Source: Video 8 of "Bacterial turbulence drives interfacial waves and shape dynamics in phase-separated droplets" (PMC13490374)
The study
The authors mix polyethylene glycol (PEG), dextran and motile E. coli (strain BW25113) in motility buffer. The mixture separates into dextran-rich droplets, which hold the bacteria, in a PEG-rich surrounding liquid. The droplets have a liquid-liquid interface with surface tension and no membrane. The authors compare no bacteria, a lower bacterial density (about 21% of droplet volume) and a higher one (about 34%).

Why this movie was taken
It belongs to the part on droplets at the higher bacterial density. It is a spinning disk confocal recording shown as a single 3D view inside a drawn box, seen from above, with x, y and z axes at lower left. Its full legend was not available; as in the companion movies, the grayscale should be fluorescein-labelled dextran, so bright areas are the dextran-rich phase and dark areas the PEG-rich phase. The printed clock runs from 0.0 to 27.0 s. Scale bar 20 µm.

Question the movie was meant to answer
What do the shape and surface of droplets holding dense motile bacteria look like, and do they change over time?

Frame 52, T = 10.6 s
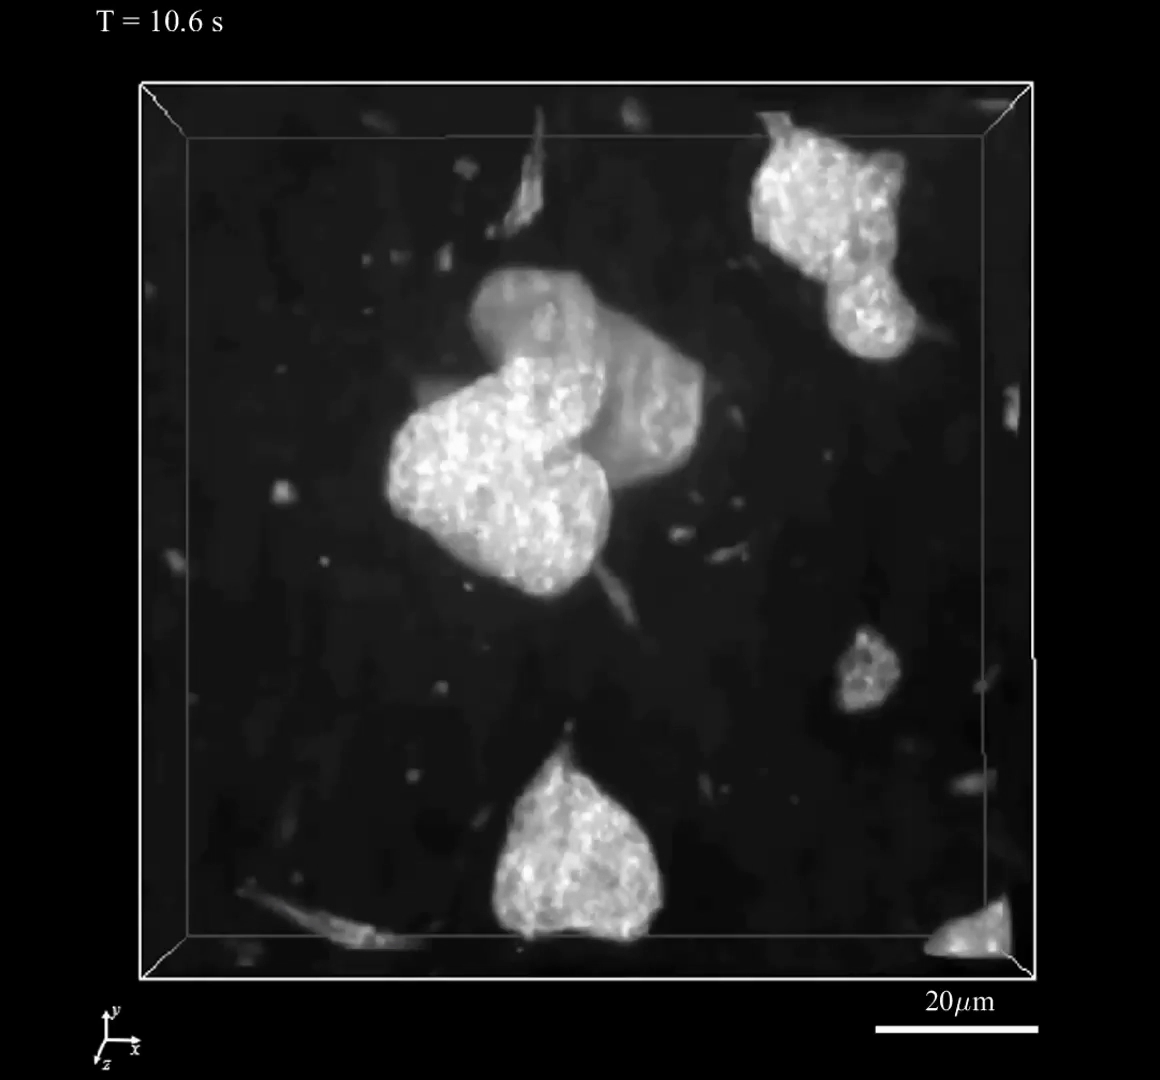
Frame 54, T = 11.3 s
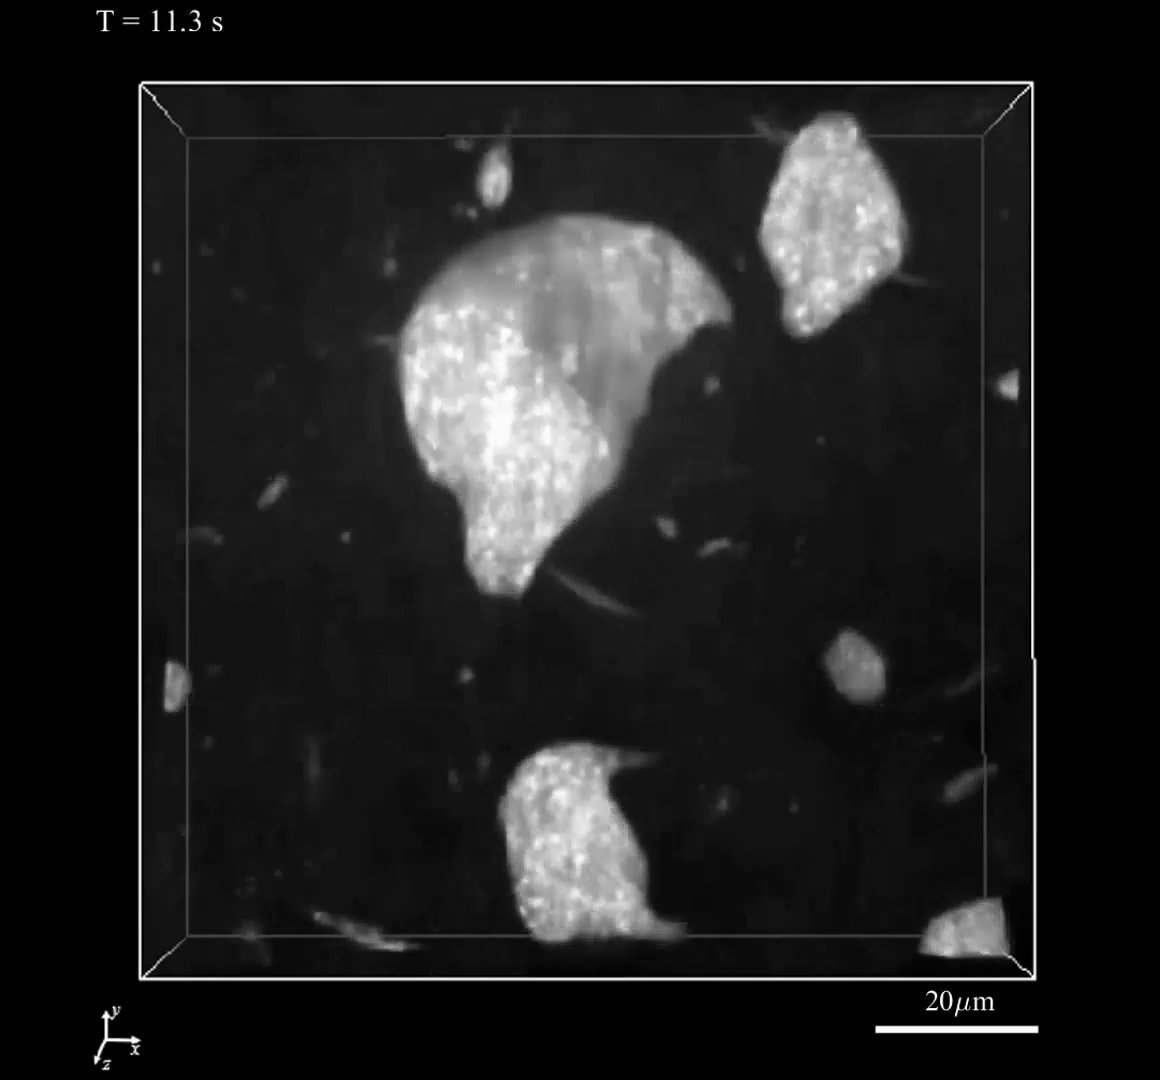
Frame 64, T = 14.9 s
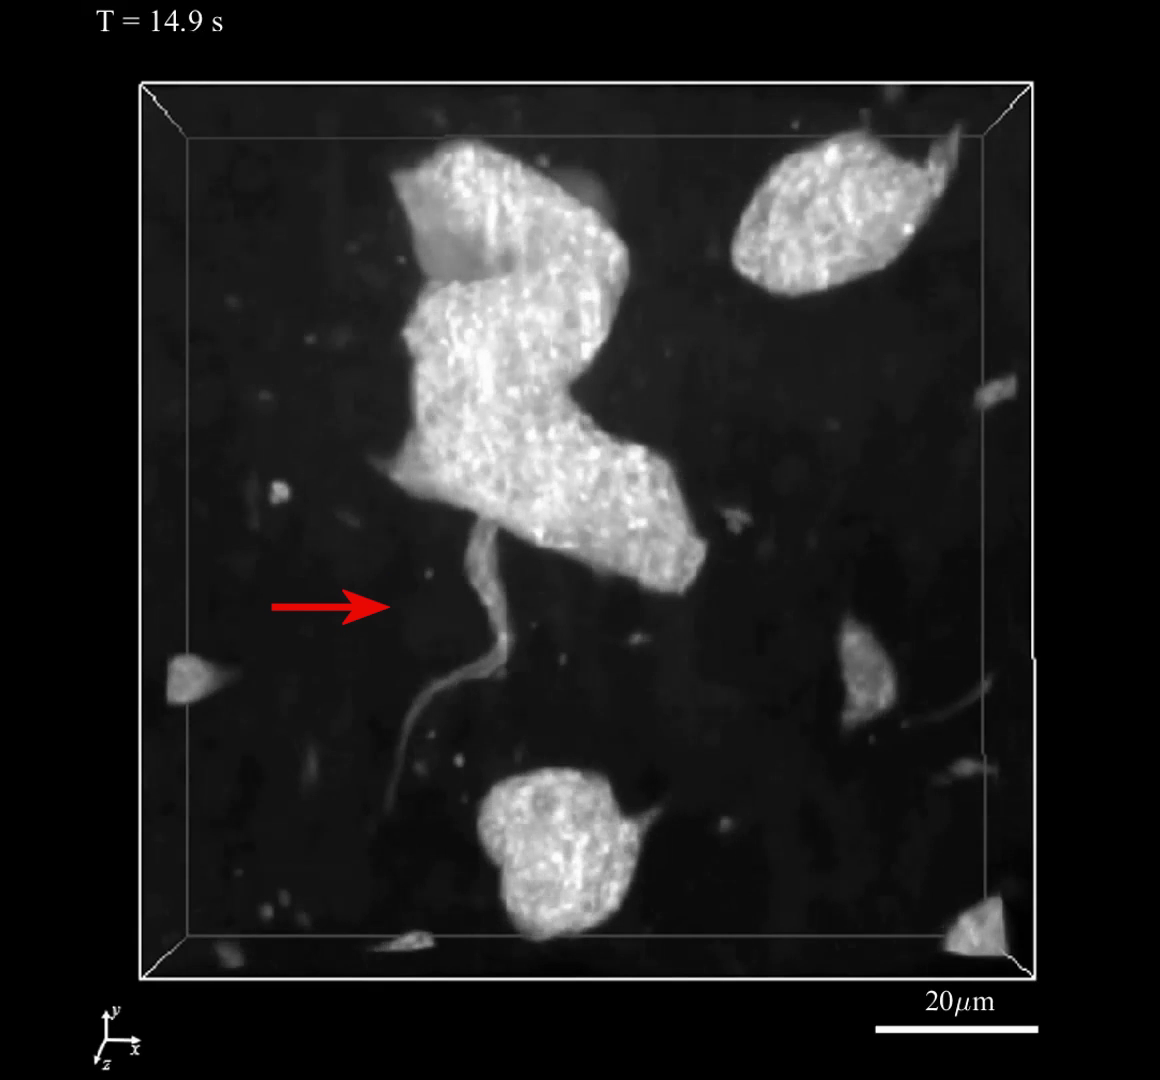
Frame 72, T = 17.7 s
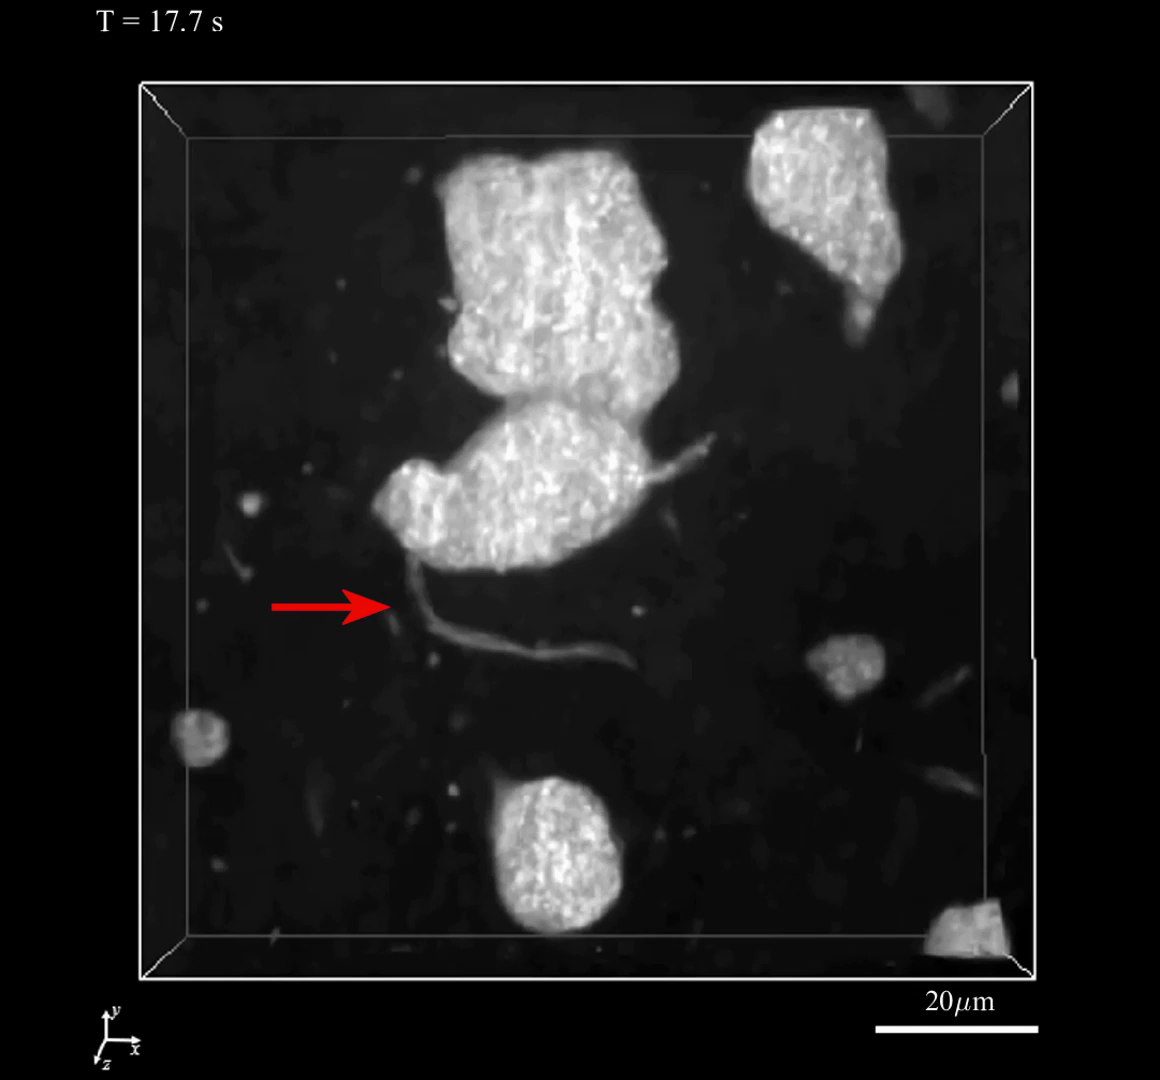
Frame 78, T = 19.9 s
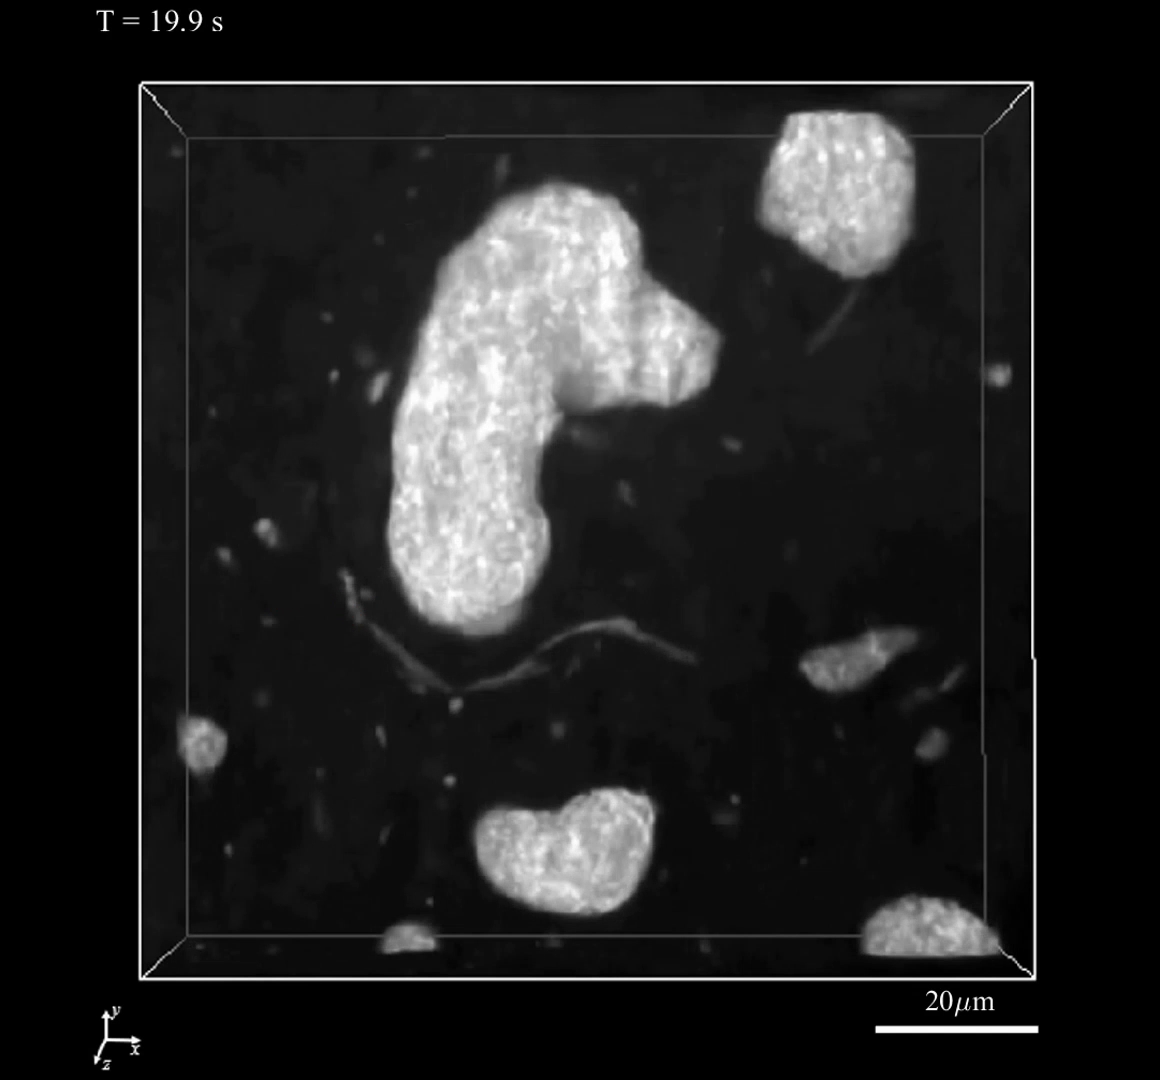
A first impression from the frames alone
A membrane-free droplet sends out a long thin tube whose tip advances at about swimming speed. Seen: the blunt lower lobe narrows and its end moves about 30 µm between 11.3 and 14.9 s (about 8 µm/s), while the base withdraws only slightly. The tube reaches roughly 40 µm and is 1–3 µm wide. Known: motile E. coli extrude tubes from lipid vesicles, where a membrane stabilises them (PMC9407364). Here only a liquid-liquid interface is present, and it should favour retraction or beading. Inference: one cell or a file of cells pushes the tip, and very low tension lets the tube survive for seconds. No cell is resolved in it.

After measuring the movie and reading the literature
Bacteria-filled liquid droplets grow thin, short-lived threads
In one recorded event, a liquid droplet packed with swimming bacteria draws out a thread about 2 µm wide and 30-40 µm long that lasts seconds; the source paper already shows this same thread, and what pushes it was not tested.

A droplet crowded with swimming bacteria pushes out a broad lobe, and the lobe narrows into a thread. In the one event measured, the tip moves 30 µm between frames 54 and 64 while the base moves about 4 µm net, and the width falls from about 7 to 1.6 µm. The first reader's numbers hold by the printed clock. The length is less sure: 41 µm by tracing at frame 64, 31 µm by the detector.

It is not one continuous tip. The thread bends at frames 64-66, and by frame 68 the bend has become its end, with the old distal part left as a faint fragment. The thread later detaches, kinks and breaks.

Threads are visible in 3 of 3 high-density close-ups, this movie included, and in 0 of 1 low-density close-up. Those conditions differ in bacterial load, so they do not isolate swimming.

The finding is in the paper. The legend names thin filaments, the text gives width, lifetime, detachment and aligned cells, and Supplementary Fig. 35 shows this same thread mirrored. The authors already contrast it with membrane tubes.

The cause is untested. No cells are resolved here, and I found no thread control with non-motile cells in the passages read; the reported non-motile control concerns coarsening. 'About swimming speed' does not fit the paper's own reference: single cells in the dextran phase swim at about 2.5 µm/s, while collective flow averages about 4 and reaches 15-20 µm/s. From the measured tension, I estimate a pull of about 24 pN on a thread of 1 µm radius, far above one cell's thrust, and a passive break-up time well under a second (inputs). Low tension and a single cell both look insufficient. Many aligned cells, or an elastic core, remain possible.

Every speed carries a caution. Matching images in the movie and in Supplementary Fig. 35 differ in time by two- to threefold, and the stated scan speed makes 0.71 s too short for a 56 µm stack. By the figure's times the tip moves at about 5.5 µm/s over frames 60-64. That is still above single-cell speed, but the gap is smaller.

Main Fig. 4d was not available, and Supplementary Figs. 29-34 and 37 were not viewed. Left open: what holds a detached thread together. Labelled cells at a verified frame rate, and non-motile cells in the same droplets, would test it.

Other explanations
1. ONE CELL PUSHES THE TIP (about 7%). For: a single cell can extrude a membrane tube (PMC9407364). Against: single-cell speed in the dextran phase is about 2.5 µm/s with a narrow distribution, below the tip speed by the movie clock (about 8.5 µm/s) and by the figure's times (about 4-5.5 µm/s). Pull-back estimate pi x tension x radius = 24 pN for 7.5 µN/m and 1 µm (tension), against roughly 0.5 pN per cell (general knowledge). Not tested directly. A file of cells, the reader's other option, belongs with the best account.

2. LOW TENSION ALONE (about 5%). Against: viscosities 7-14 mPa s give viscosity x radius / tension of 1-2 ms, so passive break-up should take well under 1 s (estimate). Tension at the thread was not measured.

3. SOLID-LIKE OR ELASTIC CORE (cell chain, flagella, DNA or polymer; about 15%). For: sharp kink and pieces lasting to frame 98. Against: it does break; no core was labelled.

4. EXTERNAL FLOW OR IMAGING DISTORTION sets the shape or speed (about 8%). For: each volume takes about 1 s and is denoised by software; the clock is doubtful. Against: the thread is followed over many distinct volumes, and similar threads are imaged in SORA mode.

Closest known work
Nearest: PMC13490374 (source, opened). Same thread in Supplementary Fig. 35; gives width, lifetime, detachment, cell alignment and the contrast with membrane tubes. Left as new: only the tip speed, the bend becoming a tip, and the clock mismatch, from one event.
PMC9407364 (opened, passages): motile E. coli extrude lipid tubes holding one or several cells; there a membrane encloses the tube and the tube propels the vesicle.
Five searches (titles and openings only) returned no other bacterial thread at a membrane-free interface.

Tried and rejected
Automatic tracing printed nothing; hand-seeded paths replaced it. Widths at frames 54 and 68 and in the proximal part of frame 76 include droplet body and are not used for the thread. First detector run printed nothing; the second counted box lines in Movie 8; the third masks them but still catches droplet edges (for example frames 22, 48 and 58). Its short Movie 2 hits (8 of 36 frames, at most 13.2 µm) all lie near the right edge of the analysed region. In Movie 7 it flagged 2 of 28 frames and missed a thread seen by eye, so its zero there means nothing. Volume from width and length was dropped because the lobe has no clear base. My earlier '3-4 µm/s' by the figure's times was too low; matching frames give 5.5 µm/s over 60-64.

